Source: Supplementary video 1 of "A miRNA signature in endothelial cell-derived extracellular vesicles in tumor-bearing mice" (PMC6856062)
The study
The authors use mice in which tamoxifen-induced Cdh5-Cre switches on the fluorescent protein ZSGreen in endothelial cells (Cdh5-CreERT2:ZSGreen l/s/l), to test whether extracellular vesicles (EVs) from endothelial cells can be identified and studied, with and without mammary tumors.

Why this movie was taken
It is part of the nanoparticle tracking analysis (ZetaView) of EVs from the blood of these mice. Platelet-free plasma was spun at 100,000 g, and the EV preparation was diluted in water for measurement. No cells are filmed: the sample is a particle suspension. This video is the total-particle reading, which the paper calls bright field; it is not specific to ZSGreen. A companion video shows the ZSGreen reading (488 nm filter). Single panel, with bright spots on a dark blue background. Whether the mouse was a control or carried a tumor is not stated in the caption. No clock or scale bar is visible in the supplied frames; frame interval and pixel size are not given. Many of the file's 3300 frames are repeats.

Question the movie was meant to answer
What particles are detectable in the plasma EV preparation, how many, and of what apparent size, judged from their motion?

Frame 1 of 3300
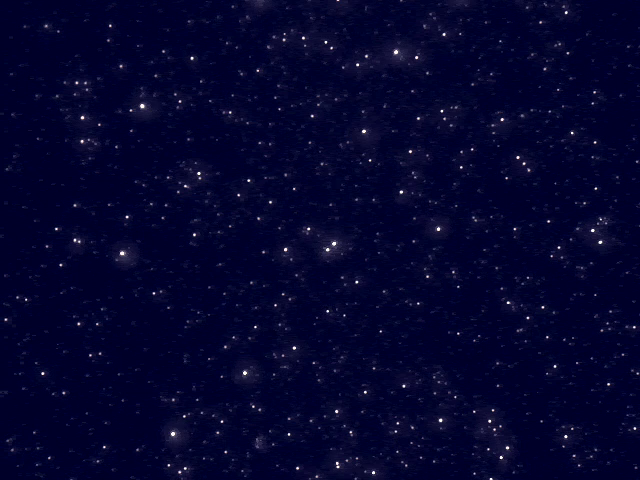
Blood plasma carries membrane vesicles shed by many cells: exosomes released when multivesicular bodies fuse with the plasma membrane, and microvesicles that bud directly from the cell surface. From other work, most plasma EVs come from platelets and blood cells, and endothelium lining the vessels adds a share. In these mice endothelial cells make ZSGreen, so their vesicles could carry it out as cargo, but this reading counts every particle that scatters enough light, whatever its parent cell. Spinning at 100,000 g can also bring down lipoproteins and protein aggregates, so a spot is a candidate EV rather than a proven one.

No cell is acting here. Water molecules buffet each particle, and smaller particles diffuse faster, so tracking their Brownian steps yields a hydrodynamic diameter.

At the start, the preparation is a well-dispersed, mixed population: hundreds of separate particles fill the field, mostly faint, with a few intense scatterers ringed by halos. Because scattering rises steeply with size, the bright minority are probably larger vesicles or aggregates, though composition and depth of focus also matter, and spot width does not give their diameter. Several particles lie close together, but one frame cannot tell bound clusters from chance neighbours, nor yet reveal motion.

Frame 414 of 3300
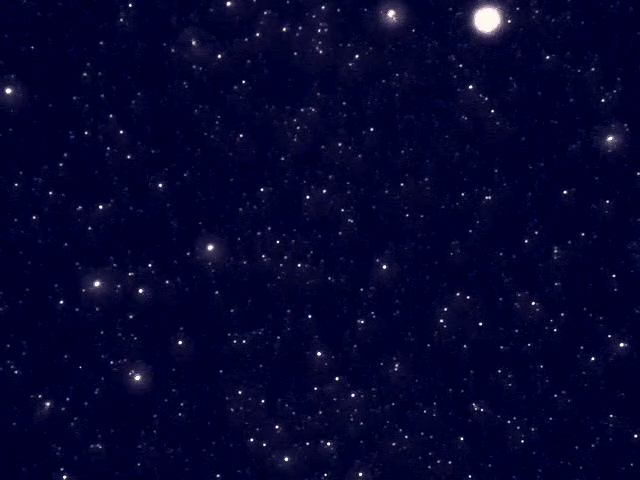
The plasma particles drift together while each also diffuses on its own. Up to frame 295 the whole population moves one way, its pace doubling from about 0.4% to 0.8% of the field height per six frames. With that drift removed, the random spread grows in proportion to time, as diffusion requires, and the brightest particles spread about 30% less than faint ones, so they are probably larger on average.

Every 60 frames the population advances at once with roughly the random spread of five ordinary steps, so recording time is probably missing there. Between 295 and 301 a different population appears, which slow drift could not deliver; the instrument probably moved, as ZetaView runs commonly read 11 places [PMC11080698].

Rare strong scatterers flicker. One is bent at frame 70, compact by 139 and dimmer by 207. After the move another is a lump at 307, nearly lost by 313 and a saturating disc at 325–331; the disc present at 414 was a compact spot at 331. Tumbling or refocusing of vesicle clumps, protein aggregates or platelet debris would explain this, and disc width is not diameter. The faint majority persists.

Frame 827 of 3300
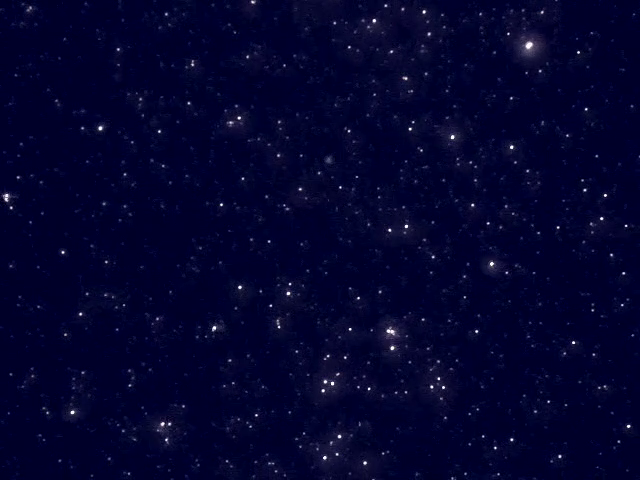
The plasma preparation is exchanged in the view in two ways: by drift, and by a move to a new place. Drift quickens from about 1.2% of the field height per six frames before frame 595 to 1.8% by 827, and carries the saturating disc out through the leading edge by about 439. Between 595 and 601 the whole arrangement is replaced at once, which drift cannot do. After that, particles can again be followed, travelling about 85% of the field height by 827, so late views still hold mostly different vesicle candidates from the earlier ones.

The strong scatterers are carried with the faint ones. Of two forked bodies at 689, one can be followed to 758, where it is lobed; its outline goes from forked to compact to cross-shaped on the way. An irregular protein or vesicle aggregate tumbling or changing focus fits, though flare also distorts such intense particles. The other fades to a weak point by 721 without visible fragments leaving.

Faint particles look drawn out at 483 and 689, but this recurs every 30 frames and lies across the drift, so it is a recording effect rather than transport.

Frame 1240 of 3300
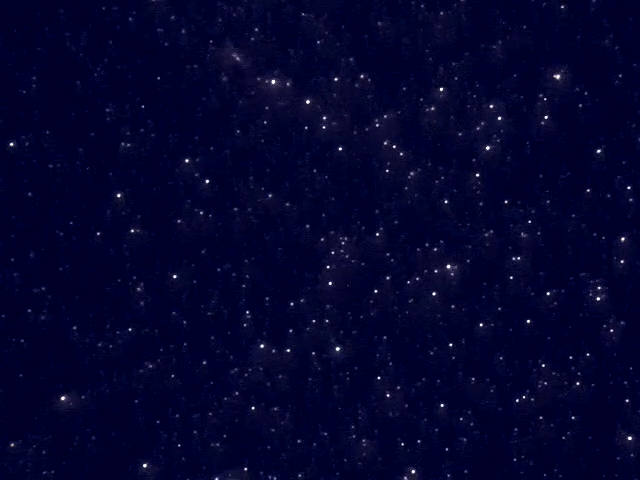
The plasma preparation keeps presenting the same kind of mixture, although its particles change. The field is replaced outright at frames 895–901 and again at 1195–1201, probably by moves to new places. Between those moves steady drift of about 2.1% of the field height per six frames, the fastest so far, carries the population through more than one whole field height. Detected spots per view fall modestly, from about 540 to 470, mainly at the second move, so this looks like a difference between places rather than loss in time.

That matters because the vesicles are suspended in water, where osmotic swelling could rupture some. No progressive loss or clumping is evident within a place, but ruptured membranes could still scatter, so intactness is not shown.

Brownian steps remain measurable on top of the drift, with the same random spread as before, so the suspension's typical mobility has not changed. The rare scatterers vary: one saturates the detector at 896, another has star-like spikes at 1102, which favours optical flare for some odd outlines. A ring-like particle at 1171 is probably out of focus. Large vesicles, aggregates and residual platelet fragments all remain possible.

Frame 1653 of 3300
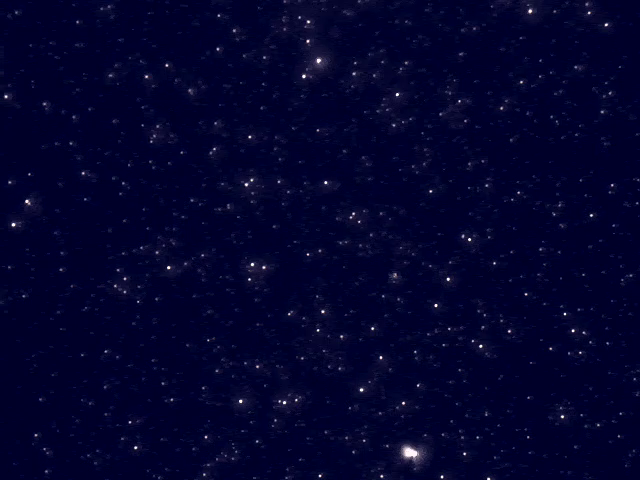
Bulk flow is carrying vesicle-sized and very strong scatterers along together. A move to a new place at frames 1495–1501 brings an exceptionally intense lobed particle into view. Between 1515 and 1584 it travels nearly a third of the field height, and several neighbours, including two much weaker ones beside it, keep nearly the same spacing. A heavy aggregate settling through the liquid should outpace small vesicles, so their shared pace points to moving fluid rather than sedimentation; across the whole population, pace is likewise unrelated to scattering intensity.

The drift has stopped quickening. It stays near 2.1% of the field height per six frames until the move, then is about 1.9% and steady, so pace seems to depend on where in the chamber the sample is read.

The intense particle's lobes change from a few thick ones to a more petal-like set and back several times. An irregular aggregate turning, or a changing focus, probably contributes, although the overexposed outline is not its true shape. It leaves through the leading edge by about 1635, carried out by the same drift. The mixed small-particle population persists, its identity and cellular origin still unresolved.

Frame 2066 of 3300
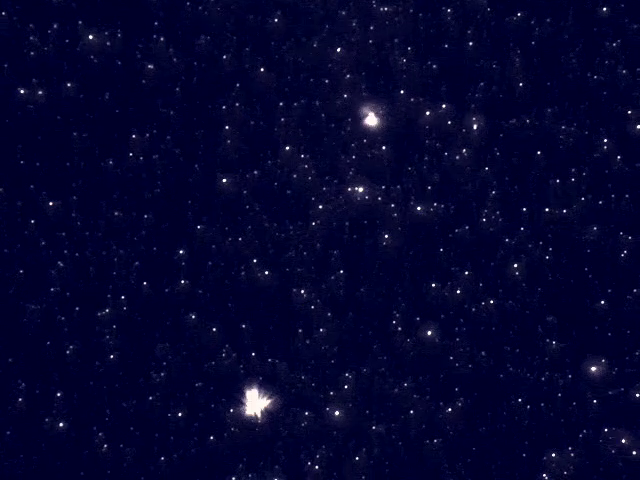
Steady bulk motion dominates the plasma particles' displacement, carrying weak and extreme scatterers together. Between frames 1722 and 1791 two intense, forked particles travel over a quarter of the field height with their spacing almost unchanged. Both vanish between 1795 and 1801, when the whole population is replaced by another probable move. From about 1870 to 2066 a new intense particle is followed at a slightly slower, constant pace, and a much weaker companion matches it. This again argues against size-dependent settling.

The pace drops from about 1.9% to 1.6% of the field height per six frames at the move but stays nearly level before and after it. A flow that is slower in some parts of the chamber than others fits this better than one dying away with time. Brownian spread around the shared path is unchanged, so sizing can rely on those deviations.

The intense pair's outlines change differently as they travel, consistent with irregular aggregates turning or changing focus. High-speed pelleting can clump vesicles and proteins, but the spiky scatterer in view at 2066 entered across the trailing edge by about 2035, so it arrived by flow rather than forming there. The faint majority persists.

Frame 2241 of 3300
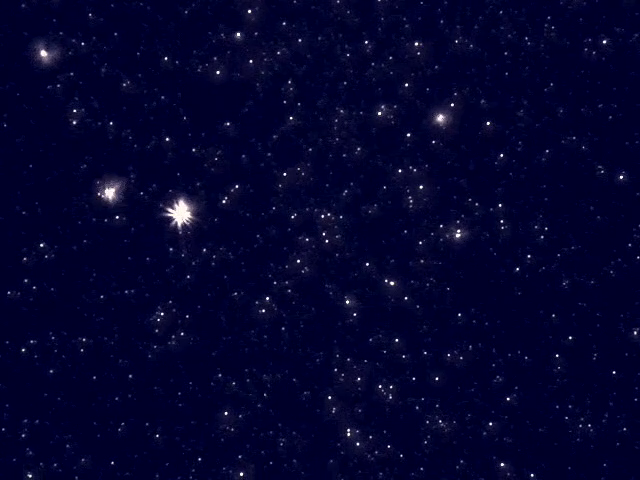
The plasma preparation is now being sampled at yet another place. The spiky scatterer at 2066 drifts with two weaker particles until 2095, but by 2101 the whole arrangement has been replaced, including a different intense particle with a new, dimmer companion. Flow slow enough to follow could not refresh the field so quickly, and this is again 300 frames after the last replacement, so a programmed change of sampling position is likely. The drift is slower here, about 1.35% of the field height per six frames.

After the jump, the pair crosses about a third of the field height between 2124 and 2241 with its spacing nearly kept. A third bright particle, followable from 2153, shares the same uneven pace. The longer steps fall where recording time is missing, every 60 frames, so they do not reflect particle size or changing flow.

The companion is elongated at 2153, compact at 2212 and irregular at 2241, which fits a non-spherical aggregate tumbling. If it is clumped vesicles, tracking would count many vesicles as one particle. The faint majority is similar, with about 7% more detected spots per view than at the previous place, suggesting that the two places hold a similar mixture.

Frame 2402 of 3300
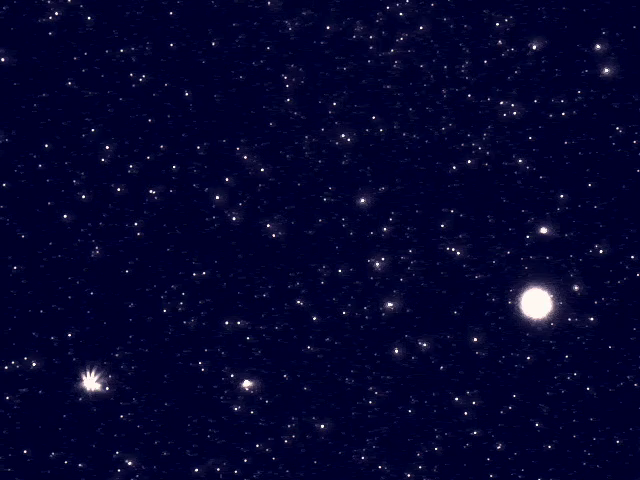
The plasma preparation is carried steadily on, then its field of particles is replaced again at frames 2395–2401, once more after 300 frames. The pair of strong scatterers followed earlier keeps its spacing to frame 2375. Its alternating shorter and longer steps match the missing recording time every 60 frames, so the flow itself is steady. Both fade near the field edge, the spiky one shrinking from saturating to a modest lumpy spot. Leaving focus or the laser sheet explains this better than an aggregate breaking up. The companion resolves into two adjoining spots by 2321, consistent with a two-part aggregate or two neighbouring particles; if joined, they would diffuse as one larger body.

By 2402 a different population is present, including a saturating disc and another spiked scatterer. About 15% more spots are detected per view than before the move, a step that comes with the new place rather than building up in time, so either concentration or the lit and focused depth varies along the scan. Faint particles are streaked sideways here, as they are every 30 frames whether or not the population changes, so this reports recording rather than flow. Vesicle-sized candidates appear widely distributed, their parent cells unknown.

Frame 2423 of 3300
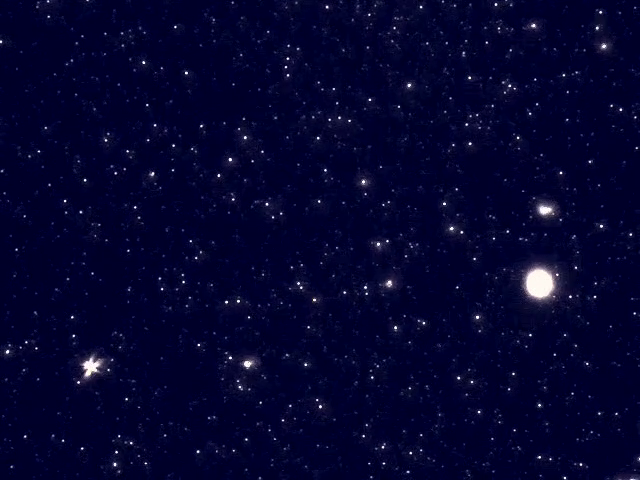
Brownian motion of the smaller plasma particles is plain within this single population. Most particles share a drift of about 1.1% of the field height per six frames, from the saturating disc to much weaker scatterers. Once it is removed, neighbours part from one another with a random spread that grows in proportion to time, and the brightest tracked particles, excluding extreme bodies, spread only about 0.6 times as much as the faint ones. Because diffusion is inversely proportional to hydrodynamic diameter, the bright group is probably about 1.6 times wider on average, so scattering does carry some size information across the population. Three particles in a short row between the disc and mid-field appear as two by 2413 and one by 2419, which fits separate vesicle-sized bodies moving past each other or through focus rather than a bound cluster.

The strong scatterer beside the disc brightens, dims, then lies elongated one way at 2419 and nearly crosswise at 2423, probably an irregular aggregate tumbling. The disc stays rounded while its width rises and falls, so it may be a more symmetrical body or simply overexposed.

The streaks at 2402 are gone by 2405 while the drift continues unaltered.

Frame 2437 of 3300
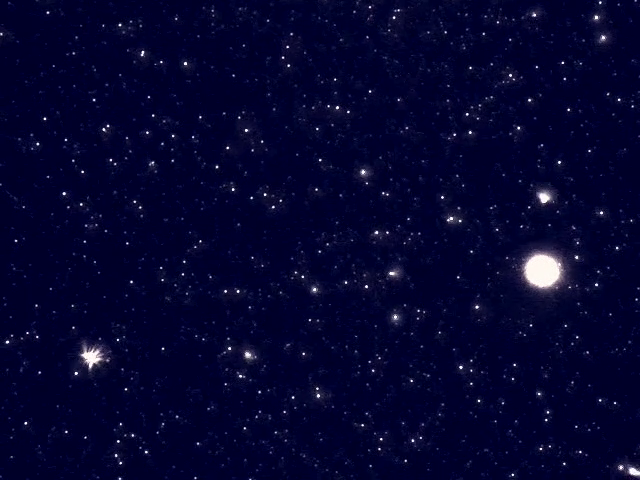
Drift continues to carry the suspension as one population, while individual particles keep their own fluctuations on top of it. The disc, the spiked scatterer and much weaker neighbours all advance the same way by broadly similar distances, with the disc's side of the field moving slightly farther, and another intense, irregular particle enters at the field edge by that same motion.

The saturating disc is about a quarter wider by 2430 and stays so. A vesicle or aggregate swelling or fusing is unlikely; probably the particle moved relative to focus or the laser sheet and overexposed more of the detector. Its elongated companion is dimmer and turned crosswise at 2430, then bright and compact by 2435, which supports tumbling. A weaker particle toward mid-field goes from compact to drawn out, so irregular bodies may also exist below the extreme scatterers.

Faint particles are streaked at 2430 without any population replacement or change of pace, so those streaks come from the recording and should not be read as vesicle motion.

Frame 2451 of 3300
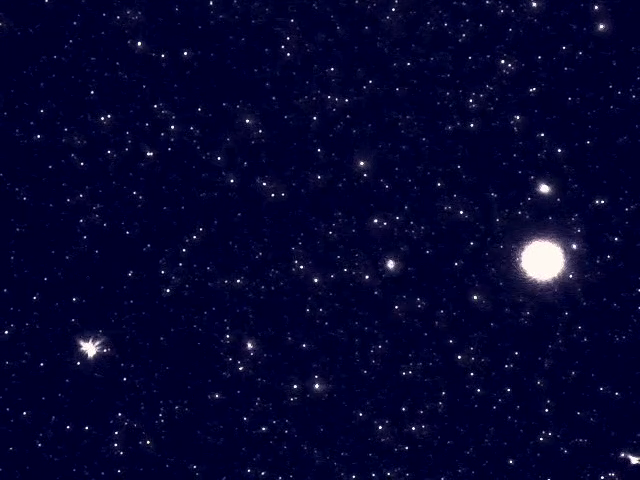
The weaker plasma particles keep changing partners while slow drift carries everything about 2% of the field height. One faint pair between mid-field and the disc is reduced to a single particle by 2442, while a single particle beyond the disc appears as two from 2446. That fits independent diffusion, sideways and in depth, though a bound pair turning edge-on could look similar.

The weaker mid-field particle gives the clearest sign yet of tumbling: it lies crosswise at 2437, is bright and compact at 2442, then elongated the other way at 2446. This is probably a non-spherical aggregate or doublet, which tracking would count as one body.

The saturating disc widens by roughly another quarter, so its earlier size was not a plateau. The spiked scatterer does not broaden and a haloed mid-field neighbour fades, arguing against a general rise in illumination. Changing depth or orientation is likelier than swelling, so for any single body scatter remains a poor guide to size.

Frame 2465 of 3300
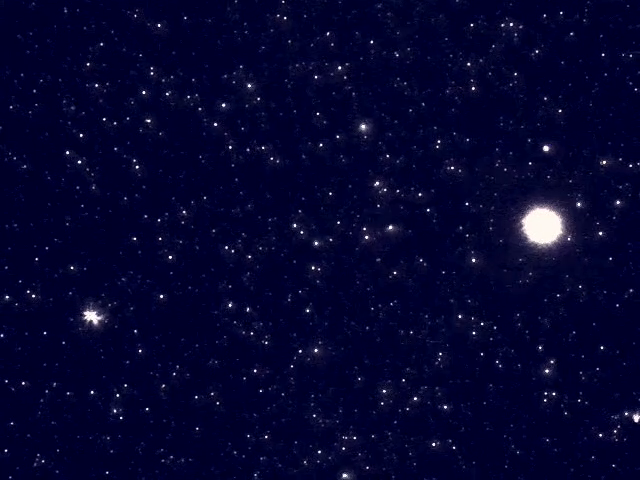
The suspension drifts steadily, but the recording skips part of it: most of a shared displacement of about 7% of the field height falls between frames 2453 and 2458, with only small steps on either side. Weak and intense particles make this large step together, and its length is about five ordinary steps. The random spread of particles across it is also that of about five steps. A fluid surge would lengthen the drift without adding diffusion, so missing recording time explains the step, as at earlier 60-frame marks. The extra rearrangement of faint neighbours, and the slightly different advances of the disc and the compact scatterer beside it, are what independent diffusion over that longer time would give. The sideways streaks at 2458 lie across the drift, so they are not its motion trail.

The disc narrows by 2453, widens by 2458 and narrows again by 2465, so its widening is a reversible fluctuation, which argues further against swelling. Some particles dim at 2453, but typical brightness over the field is unchanged and the spiked scatterer does not shrink, so illumination did not dip; separate tumbling or refocusing fits better.

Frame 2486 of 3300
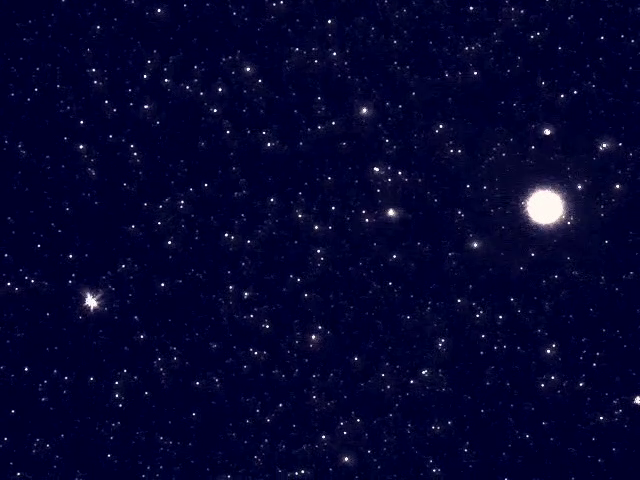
The suspension keeps drifting as one population at its ordinary pace, about 4% of the field height in all, with no skipped time in this stretch. Particles on the disc's side of the field, weak and strong alike, travel about a sixth farther than those around the spiked scatterer. That pattern follows location rather than brightness, so a gentle gradient in fluid speed is likelier than faster settling of heavy bodies. The disc now slightly outpaces the compact scatterer beside it, opposite to the last interval, as two bodies diffusing independently in the same flow should do.

Individual scattering fluctuates out of step. At 2479 the disc is widest and an off-centre haloed particle brightest, while the compact scatterer and another haloed particle are dim. This argues against a common illumination change and fits separate turning or depth shifts. The mid-field irregular particle is drawn out at 2472, diffuse at 2479 and compact by 2483, consistent with an aggregate or doublet tumbling through focus. No fusion or break-up is evident, and the faint majority remains.

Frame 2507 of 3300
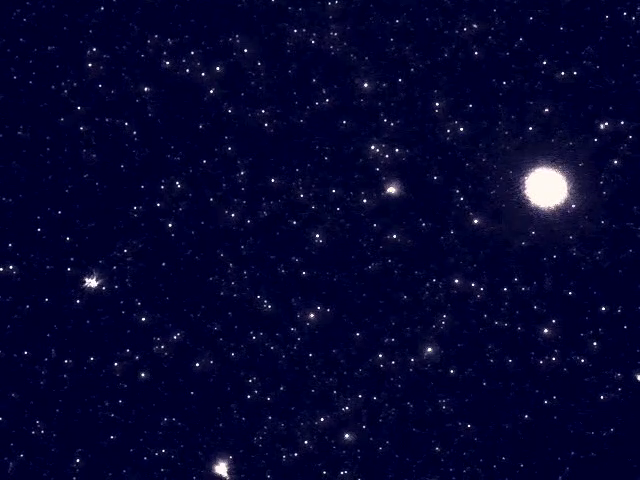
Drift of about 4–5% of the field height carries the plasma particles along together and brings another very intense, irregular body in at the trailing edge by frame 2497. It arrived from outside the view, so it did not form by clumping here. The side-to-side gradient in fluid speed persists: particles on the disc's side cover about 4.4% of the field height against 3.8% around the spiked scatterer. Individual particles stray from this trend, some haloed mid-field ones moving farther and some sharp ones less, but by amounts that their own diffusion can produce.

The compact scatterer beside the disc stays bright to 2497, then nearly vanishes by 2503 and is only a weak point at 2507. The brightest mid-field particle meanwhile dims and recovers twice, ending irregular. Reorientation or depth shifts of non-spherical bodies explain this better than break-up, since no fragments separate. The disc again widens and partly narrows. The faint majority persists.

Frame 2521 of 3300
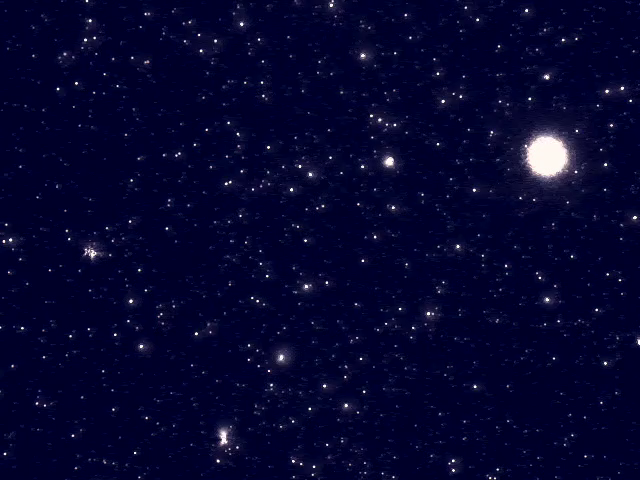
The plasma particles advance in another abrupt shared step at the expected 60-frame mark, where recording time is missing. Nearly all of about 6% of the field height falls between frames 2514 and 2519, as in the step near 2453–2458. Strong and weak scatterers move by similar distances, so size-dependent settling still explains it poorly.

The particles have also diffused about as far as they do in five ordinary steps, which a surge of fluid would not cause. Four close neighbours above the brightest mid-field particle re-form into a slanting row by 2519, fitting separate bodies rather than a rigid cluster. A haloed scatterer becomes prominent in the lower mid-field without having entered from an edge, so it probably moved in depth or turned.

The spiked scatterer dims into a grainy patch, and the recently arrived irregular body weakens and elongates into two lobes, while the mid-field particle brightens. These opposite changes fit reorientation or refocusing. The grains stay together, so they do not show an aggregate breaking up.

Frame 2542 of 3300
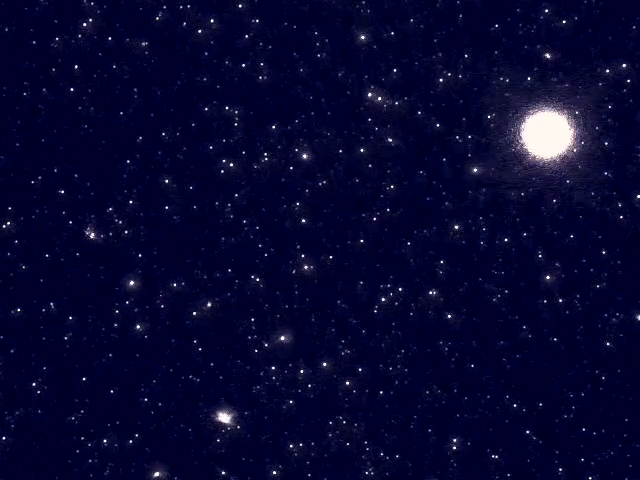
The plasma particles resume a steadier drift, with no repeat of the abrupt step before 2521. Weak and strong bodies on the disc's side of the field cover nearly 5% of its height, against just under 4% around the spiked scatterer. This again follows location rather than brightness, so the gentle side-to-side gradient in fluid speed continues, and settling by mass does not fit.

The saturating disc is less symmetrical than I suggested: it is a tilted oval at 2525, nearly round at 2531, flattened sideways at 2539, then about half as wide again by 2542. A non-spherical aggregate tumbling is plausible, though overexposure hides its true outline. Meanwhile the brightest mid-field particle fluctuates and ends as a weak point, the spiked one fades to a few grains, and the two-lobed body shifts from lengthwise to crosswise. These out-of-step changes fit turning or depth shifts rather than vesicles swelling or breaking up. The faint majority persists.

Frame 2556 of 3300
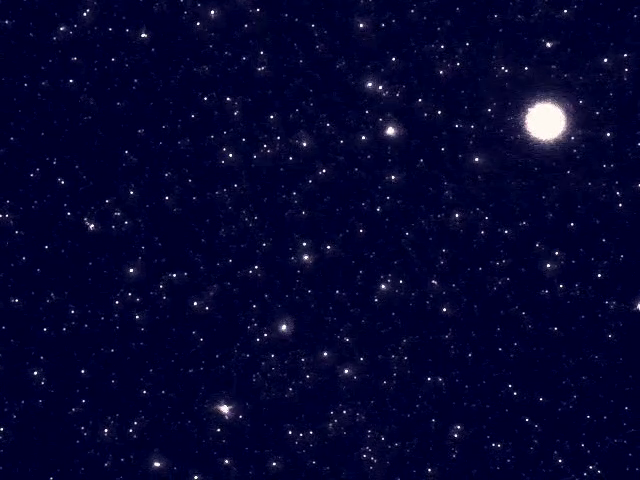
Drift continues at the same pace, about 2–3% of the field height over this shorter interval, while the plasma particles keep one recognisable arrangement. The population still moves a little faster on the disc's side than around the spiked scatterer. A sharp particle near that scatterer travels about half as far again as it does, which over so few steps is within reach of individual diffusion and does not contradict the gradient.

The brightest mid-field particle, only a weak point at 2542, strengthens by 2549 and is intense and haloed from 2554. It has therefore neither dissolved nor broken up; turning or returning toward focus is likelier. Meanwhile the disc narrows by about a fifth, and a haloed lower-field particle fades to haze. The two-lobed body broadens at 2549, then becomes compact, again consistent with an irregular aggregate tumbling. Such opposite, reversible changes mean a momentarily dim particle can still be present but missed by a count. The faint majority is unchanged.

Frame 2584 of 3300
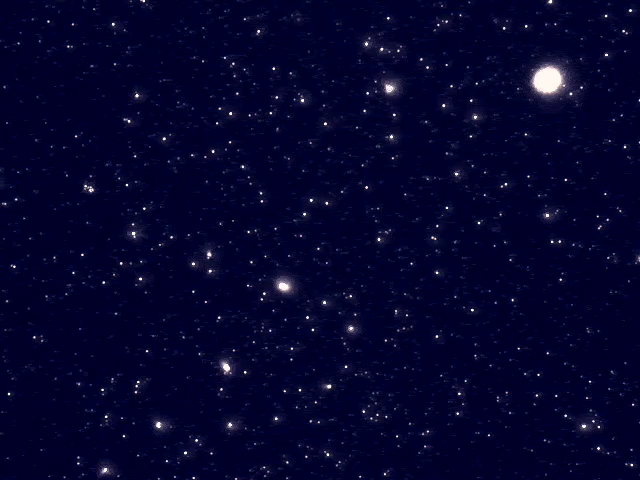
The plasma particles make another abrupt shared advance, about 6% of the field height between frames 2575 and 2579 out of nearly 9% overall. It follows the steps at 2453–2458 and 2514–2519 by about 60 frames each time, and particles again show roughly five steps' worth of random spread across it. Both facts point to a recurring gap in the recording rather than a fluid surge, so the suspension itself is drifting steadily.

The spiked scatterer's side travels about 8% while the disc and its neighbours travel nearly 9%, yet a few weaker particles on both sides exceed 10%. A mild sideways gradient with independent diffusion added, which the missing time allows to grow, accounts for this.

The disc narrows by about a third, mostly before the step, whereas the haloed particle above the two-lobed body fades to a point by 2575 and is intense by 2579. Separate refocusing or turning explains this best. The spiked scatterer's grains stay together despite the longer elapsed time, supporting one loose aggregate, or its diffraction pattern, rather than independent vesicles. The faint majority persists.

